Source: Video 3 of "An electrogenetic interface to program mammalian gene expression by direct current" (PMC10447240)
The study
The authors build a gene switch meant to respond to brief low-voltage direct current (DC) from electrodes in the culture medium. Cells carry extra KEAP1 and NRF2, a natural sensor pair for reactive oxygen species, plus a reporter gene behind a synthetic NRF2-dependent promoter (PDART).

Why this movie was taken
It is the stimulated half of a pair; the companion movie shows cells with the same plasmids and no stimulation. HEK293 cells were transfected with KEAP1 (pJH1003/pJH1004 supply NRF2 and KEAP1) and a PDART-driven GFP reporter (pJH1214; called slGFP in the caption, enhanced GFP in the text). They received 5 V DC for 20 s and were cultured for 72 h before recording on a Zeiss LSM 980 Airyscan. Green is the GFP reporter; the grey cell image appears to be transmitted light, which is not stated. Single panel. The printed clock runs from 0 to 29 sec; the stimulation is not filmed. Scale bar 50 µm.

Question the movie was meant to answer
What is the reporter fluorescence in stimulated cells, how does it vary between cells, and does it change during the recording?

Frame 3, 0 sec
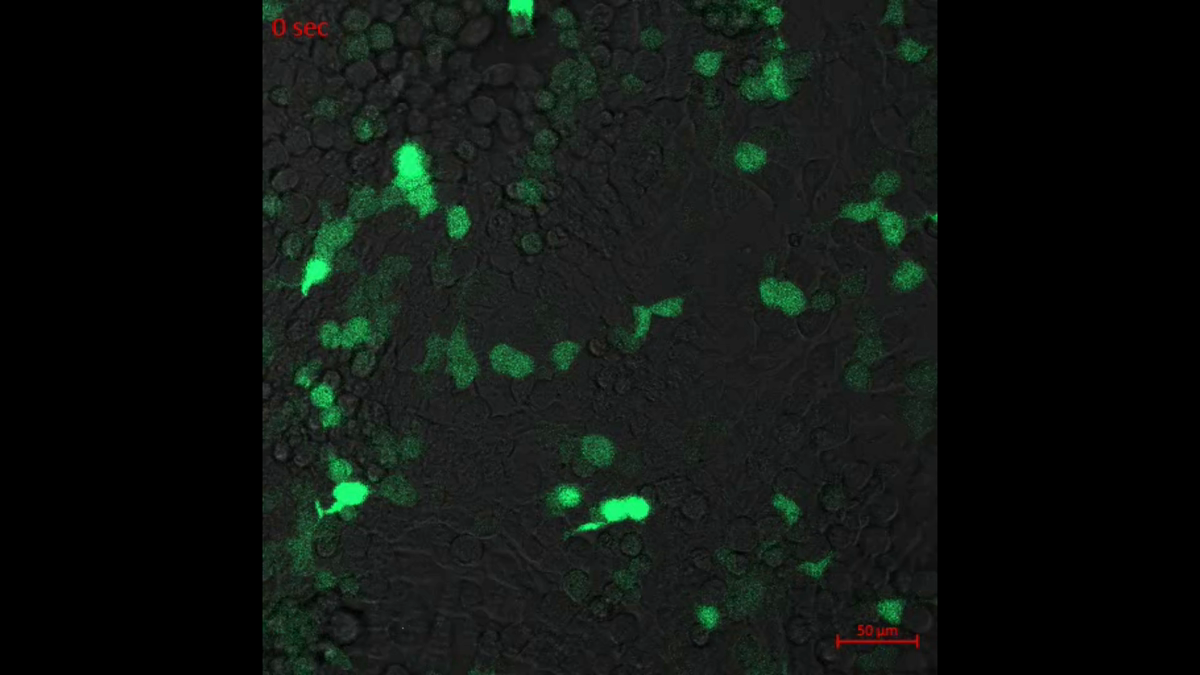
These HEK293 cells carry a redox-controlled gene switch. From other work, KEAP1 normally holds NRF2 in the cytoplasm and passes it to a ubiquitin ligase for destruction. When reactive oxygen species modify KEAP1's cysteines, newly made NRF2 escapes, enters the nucleus and activates its target promoters, here the synthetic PDART promoter driving GFP. The DC pulse is thought to supply the oxidants. It ended 72 h ago, so this half-minute recording samples the accumulated output rather than the switching itself.

The population is now expressing GFP very unevenly. A few cells are bright enough to saturate the display, many are intermediate or faint, and numerous neighbours visible only in transmitted light show no clear reporter. GFP fills whole cell bodies and the tapered processes of some bright cells, as expected of a freely diffusing protein; it reports promoter output, not NRF2's location. Both spread and rounded cells express it, so shape alone does not predict output. Unequal plasmid uptake probably explains much of the spread, with differences in oxidant exposure, NRF2-to-KEAP1 ratio and cell health possibly adding to it; cells lying out of focus would also look dimmer. Leaky NRF2 activity could contribute too, so attributing this signal to DC requires the unstimulated companion.

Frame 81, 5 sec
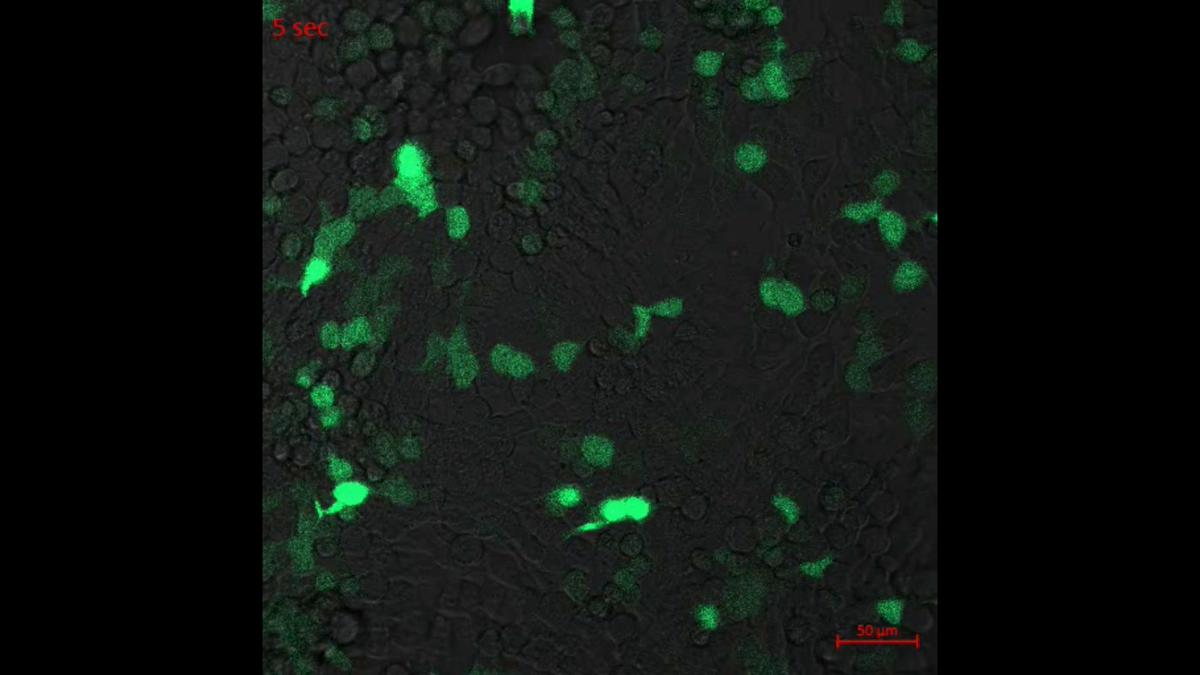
The cells hold their reporter level steady over these five seconds: the same cells stay bright, intermediate or faint, none switches on or off, and none visibly moves or changes shape. Slight shimmer in the faint cells is no larger than the noise between neighbouring frames. This is expected, because transcription, translation and GFP chromophore maturation take minutes to hours, and a stable GFP typically lasts many hours. The PDART promoter could therefore be active or already silent now, and the GFP pool would look the same. The brightest cells are also saturated, so small changes there would be hidden.

The expressing cells also keep GFP sharply confined to their bodies and processes. A soluble protein this small would be expected to escape a badly ruptured cell, so their membranes are probably intact three days after the pulse. That says nothing about the health of the rounded neighbours without reporter, which may be untransfected, unresponsive or damaged.

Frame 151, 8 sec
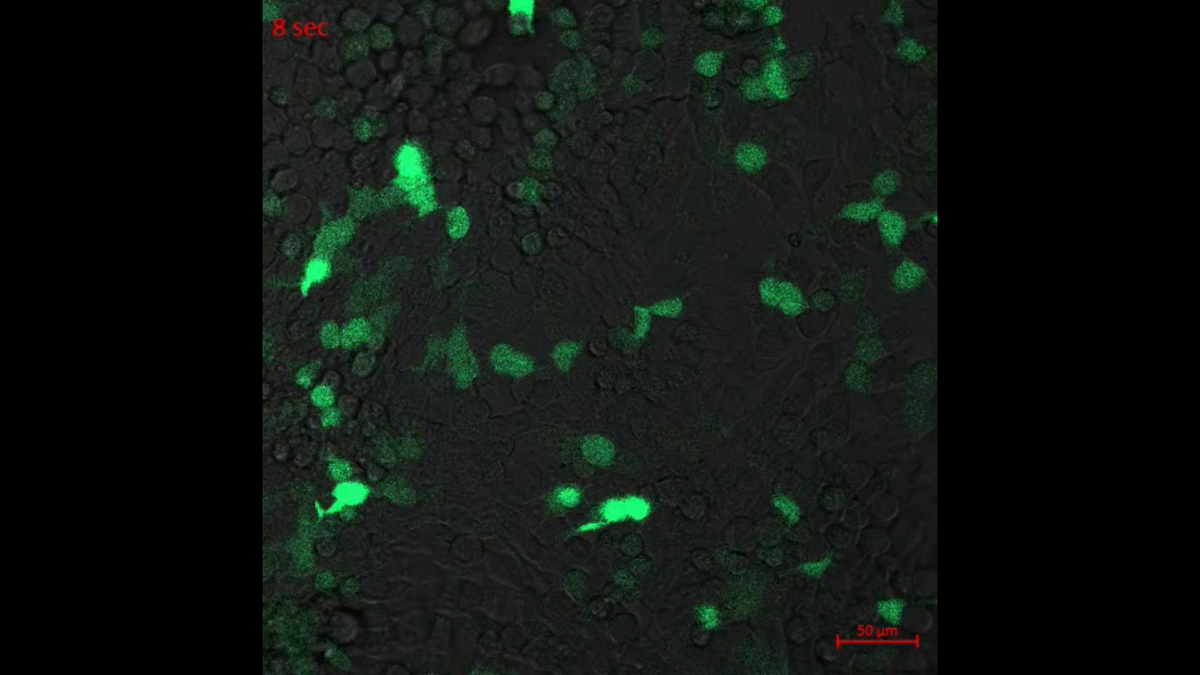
The HEK293 cells hold their GFP levels through these three seconds: the same cells stay bright, intermediate or faint, and none moves, divides or bursts. Graininess in the faint cells varies only as much as between neighbouring frames. Intermediate cells, which are not saturated, show no progressive dimming, so neither GFP loss nor bleaching is detectable.

The steady pattern says something about the source of the variation. A very bright tapered cell touches a much dimmer elongated one, although both sat in nearly the same medium and presumably met similar oxidants from the pulse. Differences within each cell, such as plasmid dose or NRF2-to-KEAP1 balance, are therefore likelier than local exposure to explain such contrasts. GFP is also too large for gap junctions, so touching cells keep separate pools. Some touching pairs match closely; they could be sisters that shared plasmids and GFP at division, but no division is seen here.

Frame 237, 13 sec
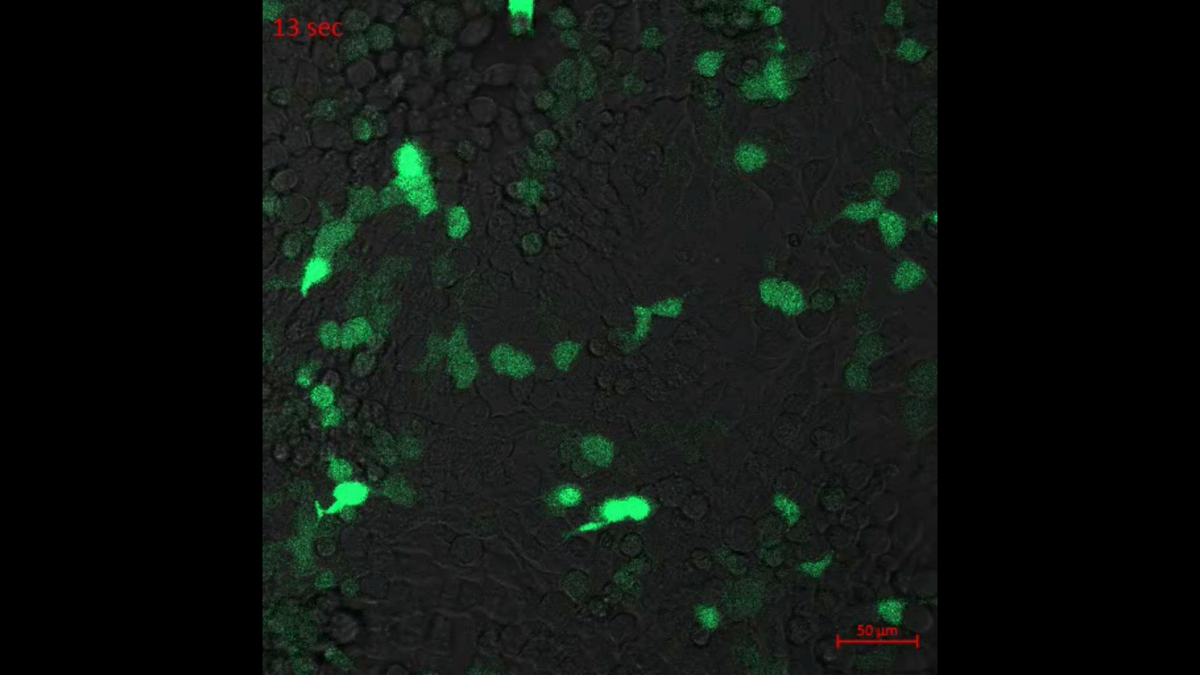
The HEK293 cells still keep their GFP pools unchanged, with no cell switching on, losing reporter, dividing or clearly moving. Faint cells waver slightly in texture and outline, but without a consistent direction, so this is better read as noise or a small focus difference than as expression or movement. Five seconds is too short for PDART output to alter a pool built up over days.

Cell shape complicates the ranking of promoter output. Broad, spread cells in the left-hand cluster look dim and diffuse beside compact, brighter rounded neighbours. Some of that contrast may come from geometry, since a flat cell spreads its GFP through a thin layer and may fill less of the optical section, whereas a rounded cell is thicker. Brightness therefore need not equal total GFP per cell. Geometry is unlikely to explain the whole range, though, because rounded cells themselves run from clearly expressing to showing no detectable reporter.

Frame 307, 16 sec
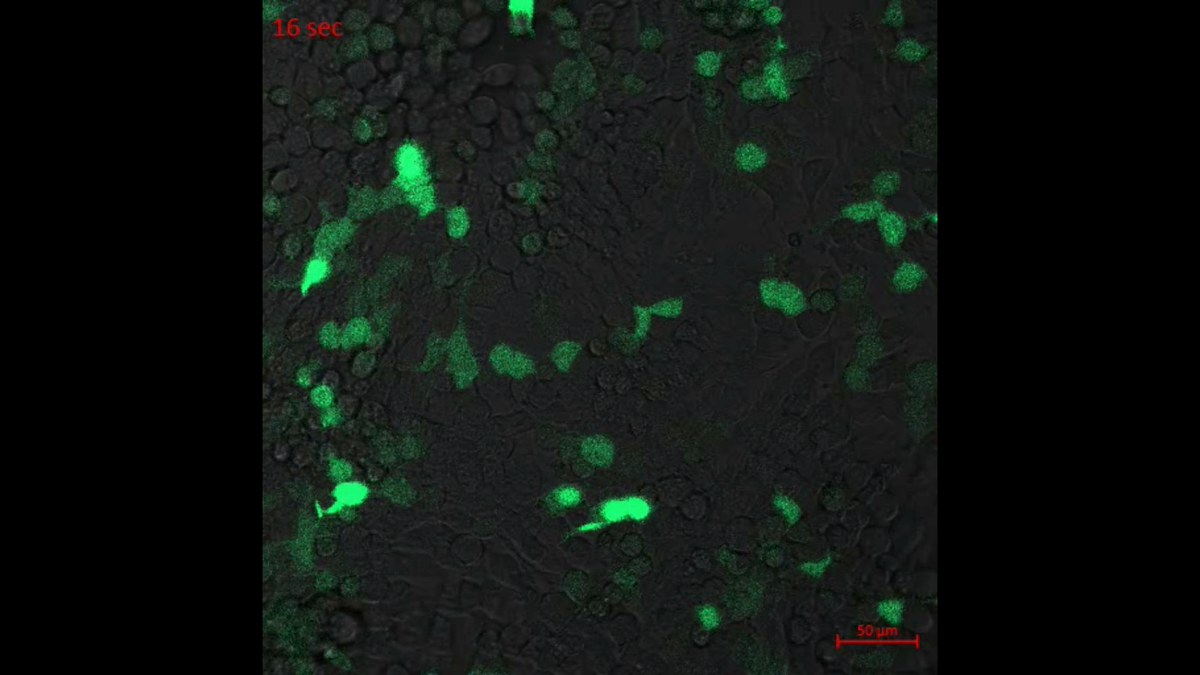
The HEK293 cells still hold their GFP pools steady, with no cell gaining or losing reporter, dividing or clearly moving. Some edges look slightly more angular, including those of spread cells in the left-hand cluster and a touching pair on the right, but no more than edges have varied from scan to scan already. The cell outlines in transmitted light are no sharper than at 13 sec, so there is no sign of either a focal shift or a change in cell shape. Grain in a weak signal is the simplest reading, and cultured cells usually crawl too slowly to reshape that much in three seconds.

Within the intermediate cells, GFP spreads through the body with no obvious dark nucleus, and a faint thin process tapers from one spread cell. Known from other work, GFP is small enough to pass nuclear pores slowly and diffuses across cytoplasm within seconds. Three days should therefore have evened it out inside each cell, while membranes preserve the differences between cells. The pattern thus probably records each cell's net history of synthesis, dilution and loss, not where NRF2 is acting now.

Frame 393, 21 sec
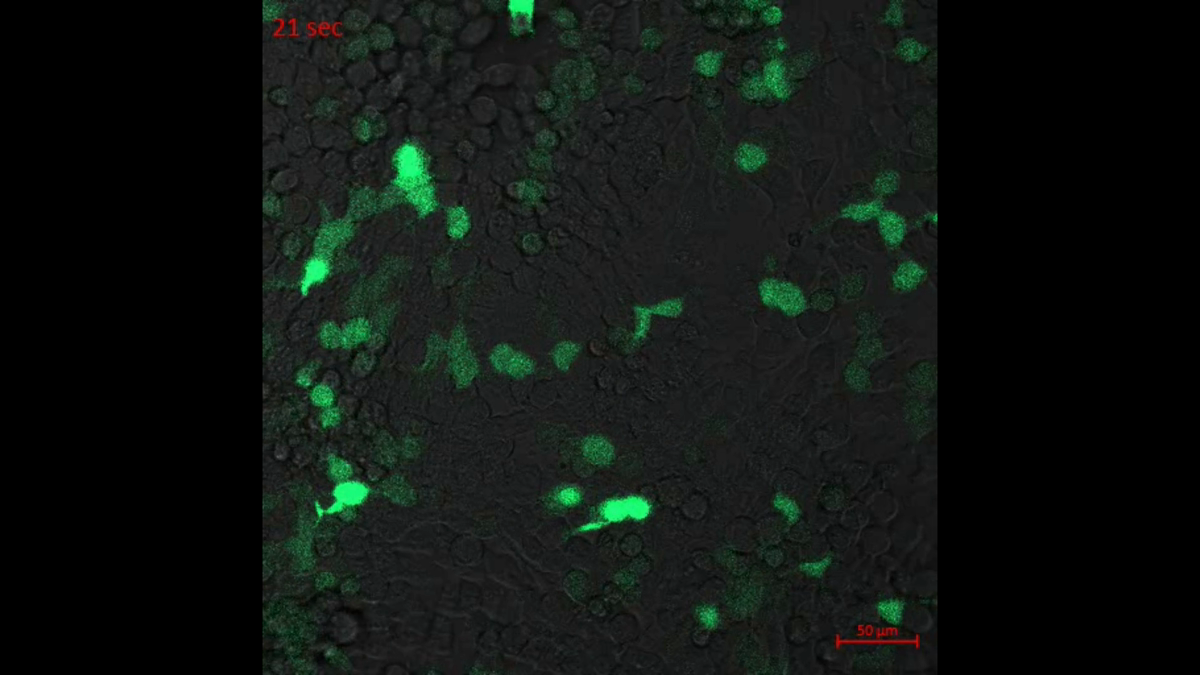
The HEK293 cells keep their GFP pools steady through 21 seconds, with the same cells bright, intermediate or faint and none lost. One intermediate patch in the left-centre row is clearly two-lobed here, as it has been since the start. It is about 30 µm long with a shallow waist, which suggests two touching or overlapping cells, although a single bean-shaped cell is possible. It is not evidence of division, since cytokinesis takes many minutes and the waist is not deepening. The faint process on the spread cell beside it also varies without retracting.

If that patch is a sister pair, its similar GFP on both sides would fit inheritance of a shared pool. HEK293 cells typically divide about once a day, so roughly three rounds could have diluted both plasmid and GFP since the pulse, if growth was normal. Some faint cells may therefore be diluted descendants of stronger expressers rather than poor responders; a single late snapshot cannot separate these.

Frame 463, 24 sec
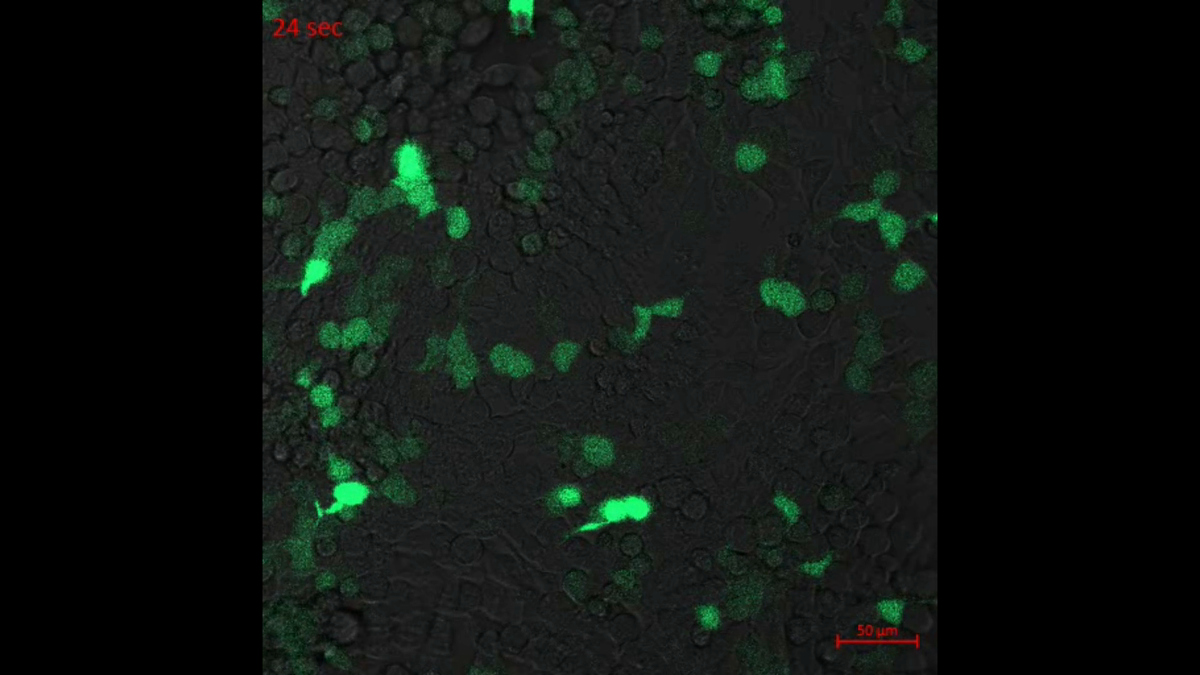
The HEK293 cells still hold their GFP pools steady, with the same cells bright, intermediate or faint and none dividing, bursting or clearly moving. The intermediate two-lobed patch in the left-centre row keeps its shallow waist; grain along its edge makes the notch look softer here, without any real change in outline. A stable waist fits two touching cells better than a cell in cytokinesis, though two seconds or even twenty would be too short to exclude a slow stage of division. Its two halves carry nearly equal GFP, so a sister pair remains possible but unproven.

The steadiness also bears on the imaging itself. From other work, intense blue light can generate reactive oxygen species, which could in principle modify KEAP1 and release NRF2. Even if that were happening here, new GFP would need far longer than 24 seconds to be made and mature, so the fluorescence seen now was almost certainly built up before recording began.

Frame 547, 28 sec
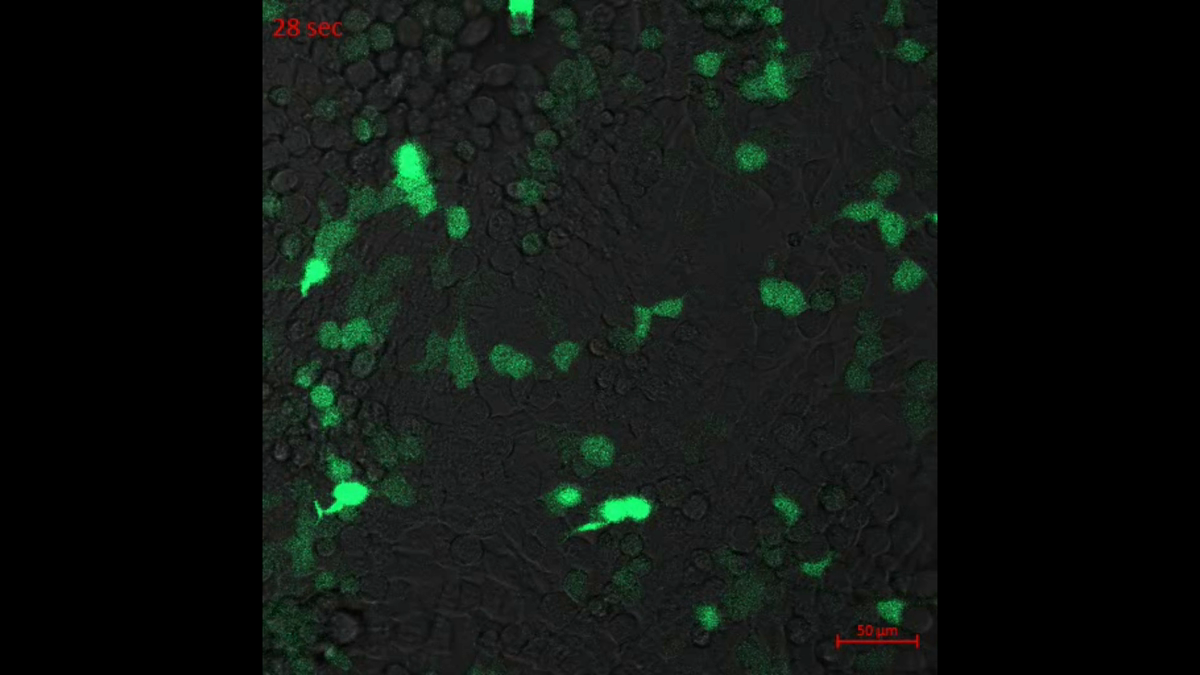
The HEK293 cells end the recording with their GFP pools essentially unchanged: bright, intermediate and faint cells keep their ranking, and none divides, bursts or clearly moves. The two-lobed patch in the left-centre row still has the shallow waist it had at the start, so it is probably two touching or overlapping cells and shows no progress toward division.

Across the whole movie, variation between cells far exceeds any change within a cell: unsaturated cells span at least threefold, while their typical drift is about 1%. That fits a GFP pool that turns over slowly and is held separately by each cell, probably at levels set largely by plasmid dose and NRF2-to-KEAP1 balance. The movie shows that many cells in the stimulated culture contain reporter, but not when PDART fired. The unstimulated companion, in a field of the same size, shows only one modestly bright patch of one or two cells. Leak through KEAP1 therefore looks small, provided the two were imaged at matching settings and transfected equally well.

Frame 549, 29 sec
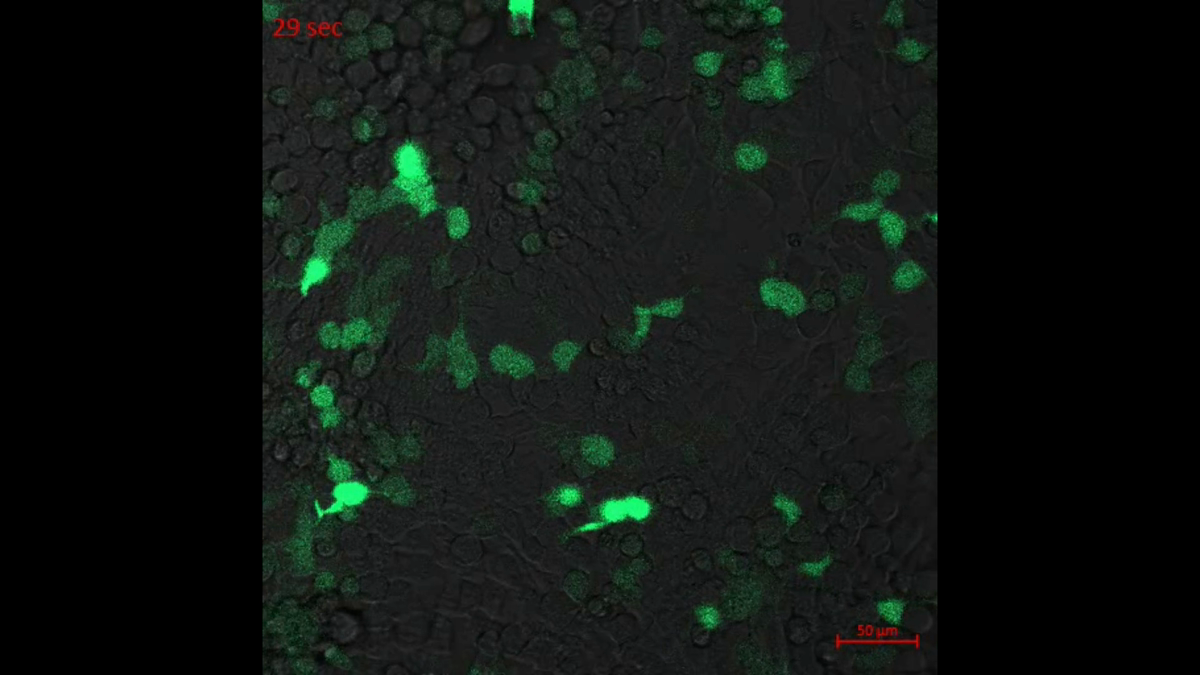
The HEK293 cells show no detectable change in their GFP pools over this last second: the same cells stay bright, intermediate or faint, and none divides, ruptures or clearly moves. The two-lobed patch in the left-centre row keeps its waist, with only grain altering its edge.

Expressing cells occur across the field, and bright cells lie among undetectable ones everywhere. They are not spread evenly, though: the quarter along the left edge carries about 40% of the GFP signal and three of the five saturated patches, while the other three quarters are roughly alike. That is a local enrichment rather than a smooth gradient. Denser cells, a better-transfected patch or clonal growth could produce it, and uneven oxidant exposure cannot be excluded because the electrode positions are not shown. The sharp contrasts between touching neighbours still point to differences between individual cells, probably in plasmid dose or NRF2-to-KEAP1 balance. The field is only about 0.4 mm wide and cells may have moved or divided during the 72 h since the pulse.

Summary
These HEK293 cells carry a switch in which KEAP1 normally sends NRF2 for destruction. From other work, oxidants modify KEAP1 and let NRF2 reach the nucleus, where here it should activate PDART and drive GFP; a 5 V, 20 s pulse does induce this circuit, with secreted reporter detectable within about 3 hours [PMC11884547]. The DC pulse ended 72 h before filming, so the movie samples stored output rather than the switching.

At 0 sec, a few cells are saturated with GFP, many are intermediate or faint, and many neighbours show none. Essentially the same ranking holds to 29 sec. No cell switches on, loses its reporter, divides, bursts or clearly moves, and small changes at cell edges are no larger than scan-to-scan noise. GFP fills cell bodies and some processes and stays within cells, so the membranes of expressing cells are probably intact. Synthesis and maturation of GFP take far longer than 29 seconds, so each cell's level reflects earlier production, dilution and loss: days of it if the reporter is the stable enhanced GFP, less if the caption's "slGFP" means a short-lived form.

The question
The movie answers most of this. Stimulated cells contain clear reporter, and its level varies from undetectable to saturating, as the 0 sec frame already shows. Neighbours often differ sharply, probably because of plasmid dose or NRF2-to-KEAP1 balance, although cell thickness and focus also affect brightness. Expressing cells are enriched along the left edge, where a quarter of the field holds about 40% of the GFP signal. During the recording, unsaturated cells typically drift by only about 1%, and a general change of 5% would have been noticed; saturation would hide small changes in the brightest cells. The movie cannot show when PDART fired. The unstimulated companion shows one modestly bright patch of one or two cells in a field of the same size, about 0.15% of the area against roughly 10% here. That supports low leak and a strong effect of the pulse, but it is one field each, and equal imaging settings and transfection are not shown. A time course from before the pulse would settle how much each cell gained.

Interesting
Several touching cells have similar GFP levels, such as the close pair at left-centre and the two-lobed patch in the row beside it, whose shallow waist persists throughout. They could be sisters that inherited plasmids and reporter together. Confidence is low to moderate, since neighbours elsewhere differ strongly. Lineage tracking from the pulse onward, with a constitutive plasmid marker, would test it.

Several of the brightest cells are tapered or have processes, whereas many rounded cells are fainter or lack detectable GFP. Attached, healthy cells might express more, or strong GFP might simply make thin processes visible. Confidence is low, because some rounded cells are clearly positive and few cells are saturated. A membrane dye, a viability dye and GFP summed through the cell's depth would separate these.

The crowded, rounded cells at upper left contain few strong expressers. Crowding could limit transfection, alter redox state or reflect damage, or these cells may lie at another focal depth. Confidence is low from one field, and crowded cells farther down the left edge include many expressers, which weakens crowding as a general cause. Z-stacks of many fields, with a transfection marker, viability stain and redox sensor, would distinguish these.

